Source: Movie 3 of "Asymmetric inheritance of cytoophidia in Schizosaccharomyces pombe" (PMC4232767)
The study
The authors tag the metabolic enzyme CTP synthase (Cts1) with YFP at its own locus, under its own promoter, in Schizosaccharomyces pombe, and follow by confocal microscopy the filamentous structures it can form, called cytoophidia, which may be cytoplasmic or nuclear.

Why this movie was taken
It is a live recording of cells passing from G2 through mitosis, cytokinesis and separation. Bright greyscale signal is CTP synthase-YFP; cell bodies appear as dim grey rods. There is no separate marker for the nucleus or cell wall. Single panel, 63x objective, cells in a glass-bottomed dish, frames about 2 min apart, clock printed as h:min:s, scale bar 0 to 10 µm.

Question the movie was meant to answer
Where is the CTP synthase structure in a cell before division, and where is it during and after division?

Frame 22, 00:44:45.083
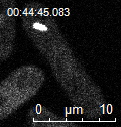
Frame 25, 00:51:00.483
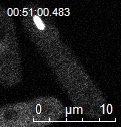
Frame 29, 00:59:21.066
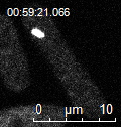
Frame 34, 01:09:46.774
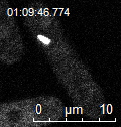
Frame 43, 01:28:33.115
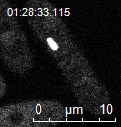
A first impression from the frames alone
Cytoophidium and presumed nucleus swap order during mitosis, moving the bundle from the old-end side to the new-end side. Seen: before about 45 min the brighter diffuse zone lies at mid-cell and the bundle lies between it and the nearer cell end. From about 1:01, and clearly by 1:14-1:28, a brighter diffuse zone lies beyond the bundle, toward that end, so the bundle sits between this zone and the septum. The daughter keeps this order, with the bundle about 2.5 µm from its new end. Known: an interphase fission yeast nucleus fills much of the cell's width, and the daughter nuclei are smaller. Inference: the interphase nucleus could act as a plug that confines the bundle to one half, and anaphase could open a gate that lets a small daughter nucleus slip past. Mitosis would then reset which pole the bundle sits beside, and the septum would trap it there. This gives a mechanical reason for one-sided inheritance without any tether.

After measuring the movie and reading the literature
Dividing nucleus seems to pass an enzyme bundle
In the one dividing fission yeast cell that could be scored, a faint spot that is probably the nucleus changes from the middle side to the far side of a bright enzyme bundle, but still pictures in the same paper suggest that most divisions do not end with that order.

The general claim, that mitosis resets which pole the bundle sits beside, lacks its tests: no nuclear marker, no z-stack, one scorable live division. The available counts do not favour it as a rule: in paired daughters drawn or stained in the paper, about 5 of 15 bundles are septum-side, 8 pole-side and 2 lateral, scored by eye on selected panels. The other division movie cannot be scored and looks polar.

What is seen is narrower and real. Fission yeast keeps its interphase nucleus at mid-cell, so a large body in one half lies between nucleus and cell end. Here a diffuse zone, 1.20-1.27 times the cell median, sits at mid-cell in frames 1-21 with the bundle about 3.9 µm toward the upper end. Between 0:45 and 0:59 the zone is lost, and the bundle makes an outward excursion to 5.5 µm from the centre. From 1:01 a zone appears beyond the bundle, which is now off-axis. From frame 34 there is one zone in each half, the upper one polar to the bundle. The septum becomes visible at about the same time. The daughter keeps this order, with the bundle 2.3-2.8 µm from its new end.

Some measurements weaken this. The polar band was already bright before mitosis (1.10, 17/19 frames), and the bundle's surroundings had a polar bias of 1.11. The evidence is the rise, to 1.24 and 1.26, together with loss of the mid zone and gain of one in the bundle-free half (19/21 frames). No zone can be placed for about 15 min, so the passage itself is unseen.

That the zones are nuclei is inferred from one zone becoming two, and from the 10 min movies, where such a zone carries the nuclear filament. Nuclear passage is then the best explanation for this cell, with the bundle's own inward movement contributing. Plug, gate and trap are untested here, and zone widths show no clear shrinkage. One-sided inheritance does not need the swap, because the bundle never leaves its half.

The source paper already concludes that the nucleus is a barrier and that G2 position correlates with inheritance, and its figure of this cell shows the bundle's three positions without a nucleus. The nearest outside result is protein aggregates that rarely cross the nucleus and may be displaced poleward in anaphase (PMC4061010). What remains new is one cell in which the order reverses around mitosis. Scoring that order live, with an envelope marker, would show how often it happens.

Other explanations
(a) Halo or blur of the bundle read as a zone: about 7%; there is a baseline bias (1.07-1.11), but it rises to 1.26 and the bundle-free half gains its own zone. (b) The zone is a cytoplasmic region, not the nucleus: about 10%; one-to-two change argues against, but neighbours show dark holes of unknown identity. (c) The bundle's own movement is the main cause rather than the nucleus passing: about 15% and overlapping with the main reading; the bundle moves inward by about 2 µm from frame 29 to 44, and cytoophidia are moved by actin (abstract of PMC6292696). (d) Dissolution and re-formation: below 3%; the bundle is saturated in every frame from 22 to 48. (e) Splice or another cell: below 3%; clock and field are continuous.

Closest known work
Nearest: PMC4232767 (source, opened): same cell; nuclear barrier, confinement to one half, stochastic inheritance (49.4 vs 50.6%, n = 178). PMC4061010 (opened, passages): Hsp104 aggregates in fission yeast stay on one side of the nucleus (3.2±1.5% cross, n = 126 cells) and may be displaced 'towards the old pole by the nucleus during anaphase'. Same: nucleus-bounded compartments, anaphase nucleus affecting large cytoplasmic bodies. Differs: poleward displacement there; septal-side ending here. Left as new: one cell in which the zone-bundle order reverses around mitosis. PMC6292696 (opened, passages): actin transport, only interphase cells tracked; no passage read treats nuclear order in mitosis. PMC10779087, PMC11432714, PMC6868507, PMC6779450: not opened, abstracts only.

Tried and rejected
Edge-based axis fit failed on most frames; replaced by a rod fit. First kymograph had a poor colour range and was redone as profiles. Over-bright daughter views not used. Frame 61 daughter segmentation merged two cells and was left out of the distances. Looking for a smaller zone after mitosis as evidence for a gate gave no clear answer. s5 was tried as a second division and could not be scored.

